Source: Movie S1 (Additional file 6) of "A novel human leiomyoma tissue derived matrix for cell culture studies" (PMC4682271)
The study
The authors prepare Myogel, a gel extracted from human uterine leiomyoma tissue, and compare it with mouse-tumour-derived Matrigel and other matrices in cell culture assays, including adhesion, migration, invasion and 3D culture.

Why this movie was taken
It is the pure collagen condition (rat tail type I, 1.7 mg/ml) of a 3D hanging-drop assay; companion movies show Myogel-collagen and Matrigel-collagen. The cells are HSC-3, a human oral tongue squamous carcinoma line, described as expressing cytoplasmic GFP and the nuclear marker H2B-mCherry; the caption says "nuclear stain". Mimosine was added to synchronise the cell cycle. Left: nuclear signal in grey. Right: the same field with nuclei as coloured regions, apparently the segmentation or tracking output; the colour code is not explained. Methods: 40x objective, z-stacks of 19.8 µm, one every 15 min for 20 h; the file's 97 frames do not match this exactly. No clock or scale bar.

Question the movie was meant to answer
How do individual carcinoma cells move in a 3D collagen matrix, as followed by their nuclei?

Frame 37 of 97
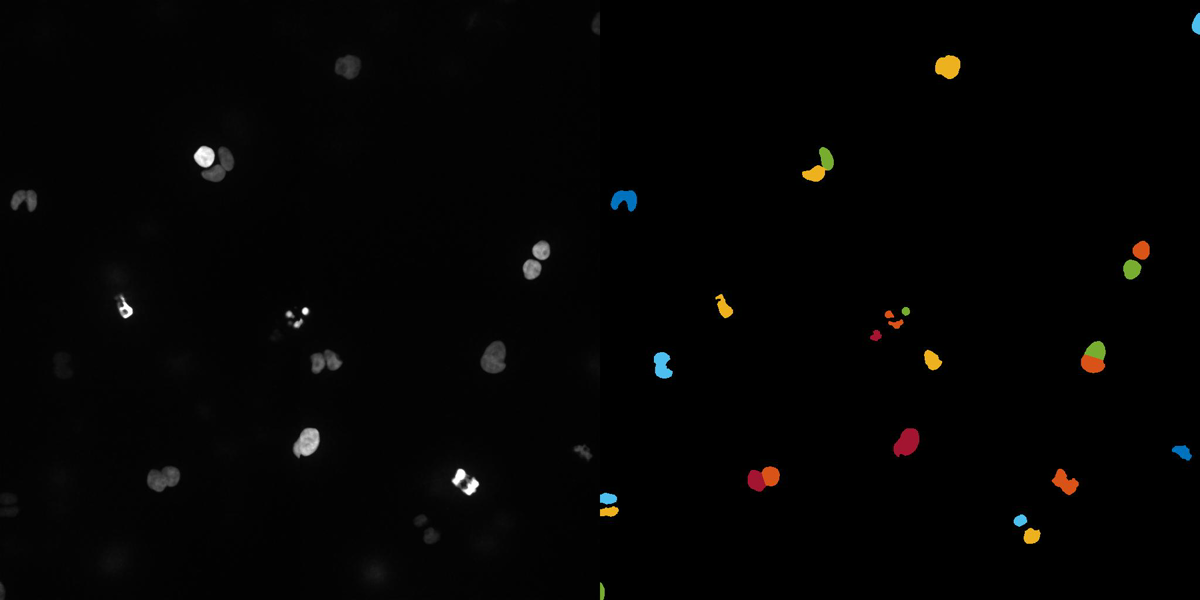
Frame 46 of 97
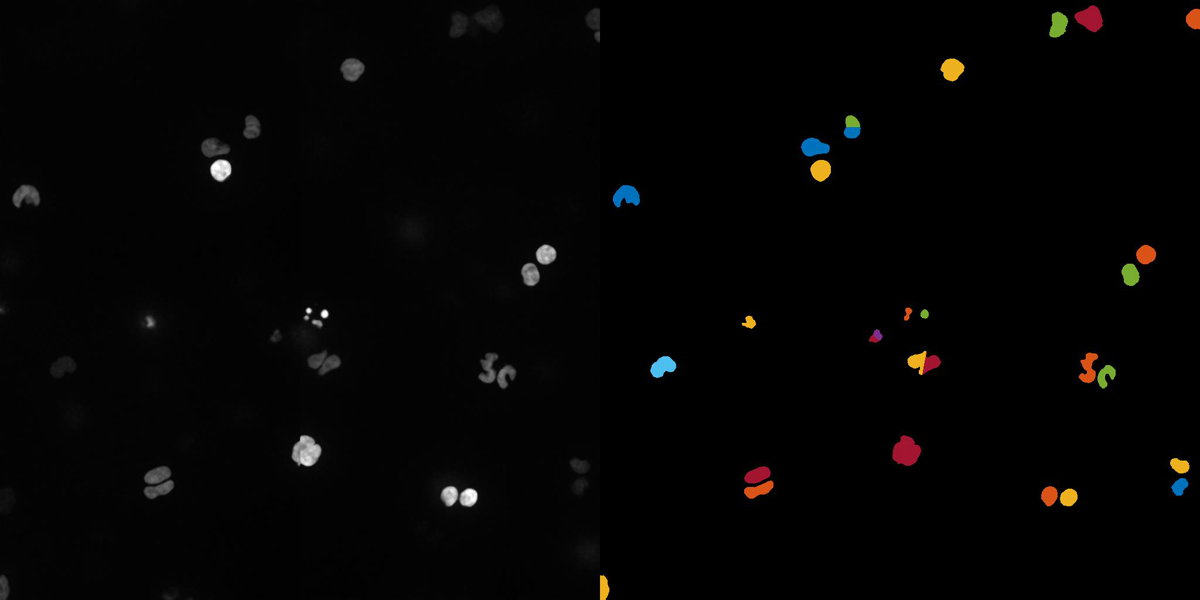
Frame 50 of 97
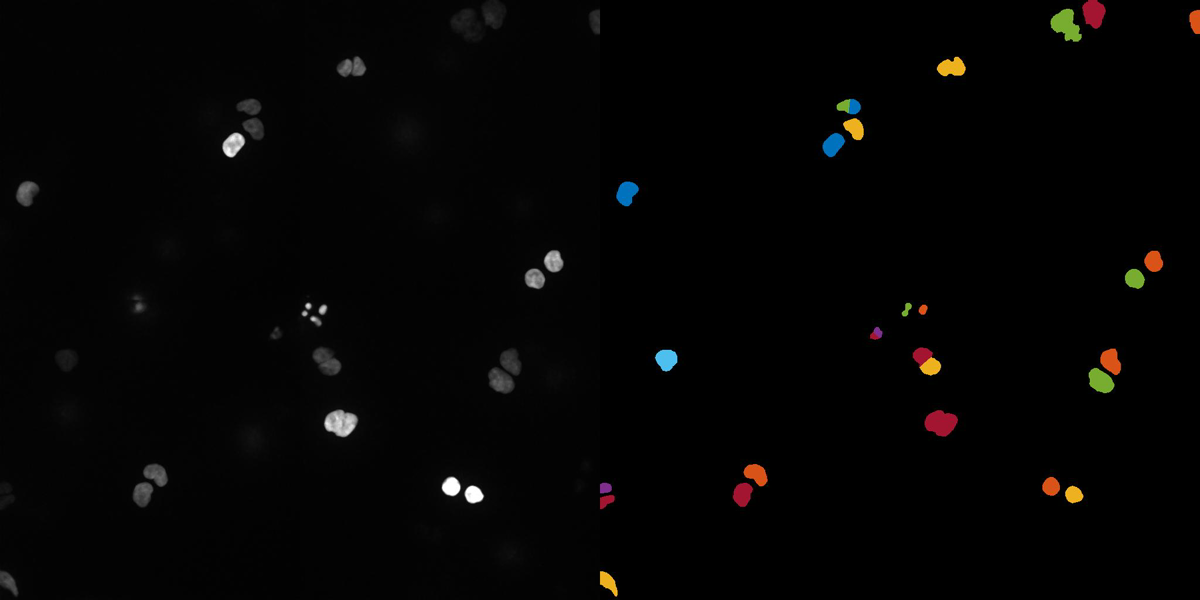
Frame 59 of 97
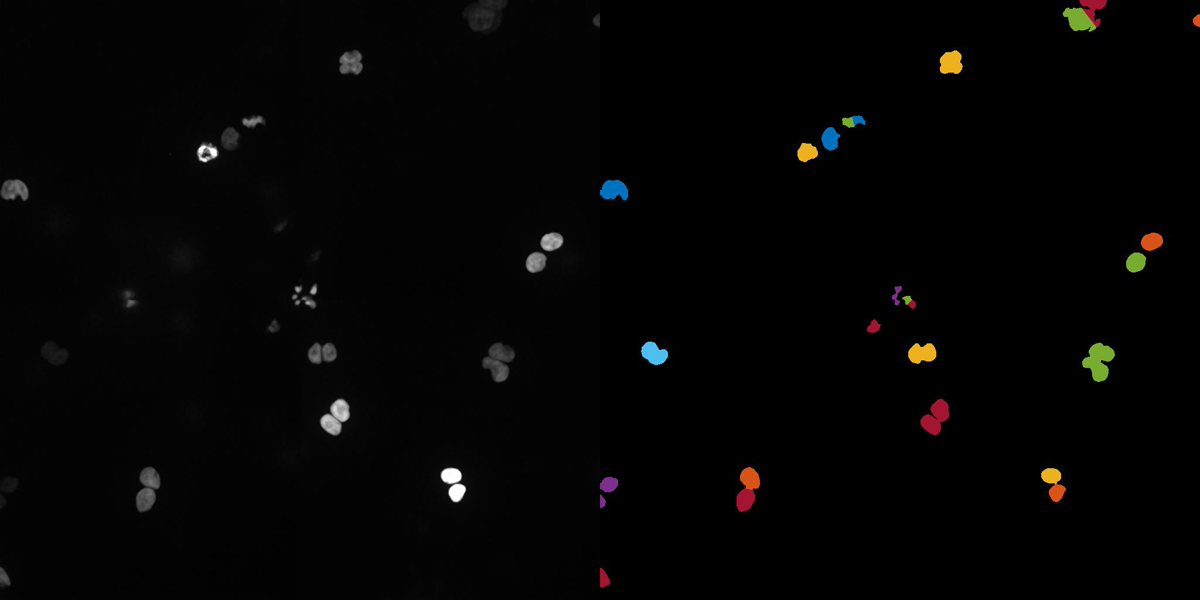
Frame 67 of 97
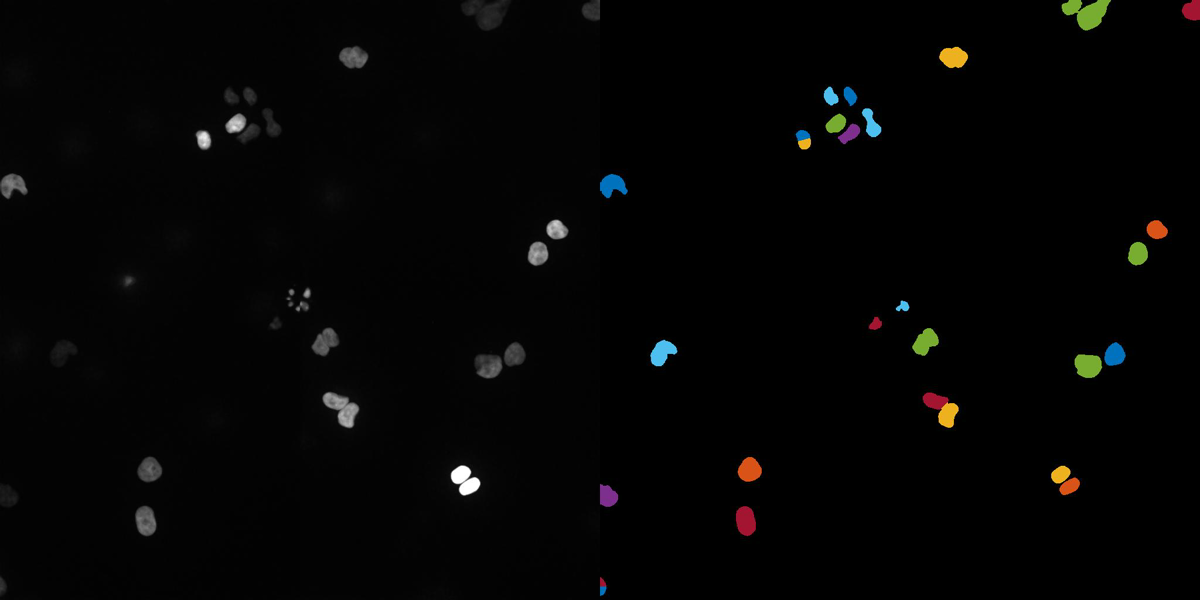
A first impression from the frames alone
Dead remnants and living pairs shift together, so much of the net displacement may not be migration. Seen, by eye on the contact sheets: from about frame 36-50 to the end, the central fragments and the small body beside them shift toward the upper border by roughly one nuclear diameter or somewhat more. The very bright, right-hand, upper and left-edge cells shift by a similar amount in the same direction. The sideways part of the shift is larger for the upper and right-hand cells, and several unrelated objects jump sideways together around frames 80-85. Dead chromatin cannot crawl, so this shared movement is passive: stage drift, gel settling, or gel pulled by the cells (inference). After subtraction, the two pairs reported as ending one to two diameters from their start may have barely migrated, whereas the lower-left cells, which moved against the shift, migrated more than they appear to. Uneven displacement could reflect real gel strain.

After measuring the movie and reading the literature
Dead and living nuclei drift together
Late in this collagen movie, the remains of dead cells and 8 of 8 tracked living cells or pairs shift the same way by about one nuclear width or more, so part of the cells' long-term displacement is passive, although the paper's average-speed ranking is not changed by it.

The cause of this movement cannot be tested here, because there are no beads, collagen image or stage log. The count for the strongest version is also mixed: after subtracting the dead-body shift, 5 of 8 living cells or pairs keep less than half of their displacement over frames 50-96, but only 4 of 8 over 38-96 and 3 of 8 over 50-80. What survives is narrower and solid.

A cell whose nucleus has broken up cannot crawl. In this field one nucleus fragments at about frames 26-33 beside a small lobed remnant. From frame 50 to 96 these two bodies moved on average 20 px right and 29 up; the eight living cells or pairs moved 21 right and 27 up. A nucleus is about 24 px wide. Of 12 tracked objects, 11 moved up and 12 right, the lower-left pair being the exception in y. A sideways jump hits 11 of 11 objects at frames 82-86. No common shift was found in frames 38-50.

For some pairs the correction is decisive. The central and right-middle pairs drop from 39 to 4 px, the bright pair from 33 to 5, though for the bright pair an earlier start removes the effect (22 to 23 px). The lower-left group gains about 1.2 nuclear widths of motion against the shift. The first reader's observation is therefore confirmed; the inference about migration is right for some cells and uncertain for others.

Bulk sample drift is the likeliest cause, but it is not a clean translation. Dead and living upward shifts differ two-fold in sub-windows, the fragments move relative to the small body, and focus changes. A strain pattern reaches p=0.03 in one window but predicts the sideways shift worse in the other two.

Both companion movies shift toward the same border, 6 of 6 selected objects in each, with different timing and no synchrony.

The consequence for the paper is small. Figure S2 plots only average speed from one experiment, and my step ranking (Myogel, collagen, Matrigel) matches it with or without correction. Shared motion is 1-6% of single-step variance but 80% of y variance over twelve frames in Matrigel. The passages read describe no drift correction; Figures 2 and 3 show other assays.

Drift correction with an inert speck as reference is established in 3D gels (PMC6324209). This is a quality warning about net displacement and persistence in three movies, not new biology.

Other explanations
1. Real gel strain, from cell traction or uneven settling, as an important contributor (about 18%). For: affine permutation p=0.03 jointly in frames 50-96 (x 0.02, y 0.14); leave-one-out x error falls 5.6 to 3.2 px; unequal dead and living shifts; in Matrigel one small bright nucleus recedes from two others (353 to 381 and 303 to 334 px). Against: in the other two windows affine prediction is worse for x (10.8 to 11.9, 6.3 to 8.4 px), living cells add their own motion, depth drift confounds, and the Matrigel effect is mostly one object.

2. Coordinated active migration (about 4%). Against: 2 of 2 clear dead bodies move with the living ones, and the jump is field-wide.

3. Tracking or selection artefact (about 3%). Against: visible by eye and shared variance also appears in unselected nearest-neighbour tracks. For: objects were hand-picked, and the collagen y common variance at 12-frame lag is not separable from zero.

4. Dead bodies pushed by neighbours: a local contributor (fragments moved about 10-20 px relative to the small body), not the field-wide shift.

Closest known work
PMC6324209 (opened, passages), nearest: 3D hydrogel migration imaged every 15 min; videos drift-corrected and noise measured by tracking a speck or bubble. Same principle of an inert reference. What is left as new: only that these published movies carry such a drift, shown with dead nuclei.
PMC10022679 Fast4DReg (opened, passages): sample drift is common; software for lateral and axial correction.
PMC11355451 (opened, passages): multi-sample microscopy brings jitter and stage drift that must be separated from cell motion; not 3D gel.
PMC9098560 (opened, passages): measures collagen fibre displacement by migrating cells, the strain rival; no field-wide shift in the passages read.
PMC3137636 (opened, passages): "drift" there is tracker drift; not a match.

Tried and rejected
"Most net displacement is passive" as a general statement: 5 of 8 in one window, 3-4 of 8 in others.
Synchronous stage drift across wells: correlations -0.31 to 0.11; simultaneous imaging is itself unknown.
Drift as the cause of the speed ranking: unchanged after correction.
Affine strain better than translation: not robust.
Three dead bodies: reduced to two, the left-hand one is uncertain.
Automatic lower-left track: replaced by whole-group segmentation.
Earlier coherence of 0.98: it left out the lower-left pair; 0.94 with it.
Upper-left cluster: loses focus, no usable net value. Middle-low group: raw about (+14, -19) px over frames 50-96, left out of the 12 because it divides.
Micrometres: no scale bar, not used.

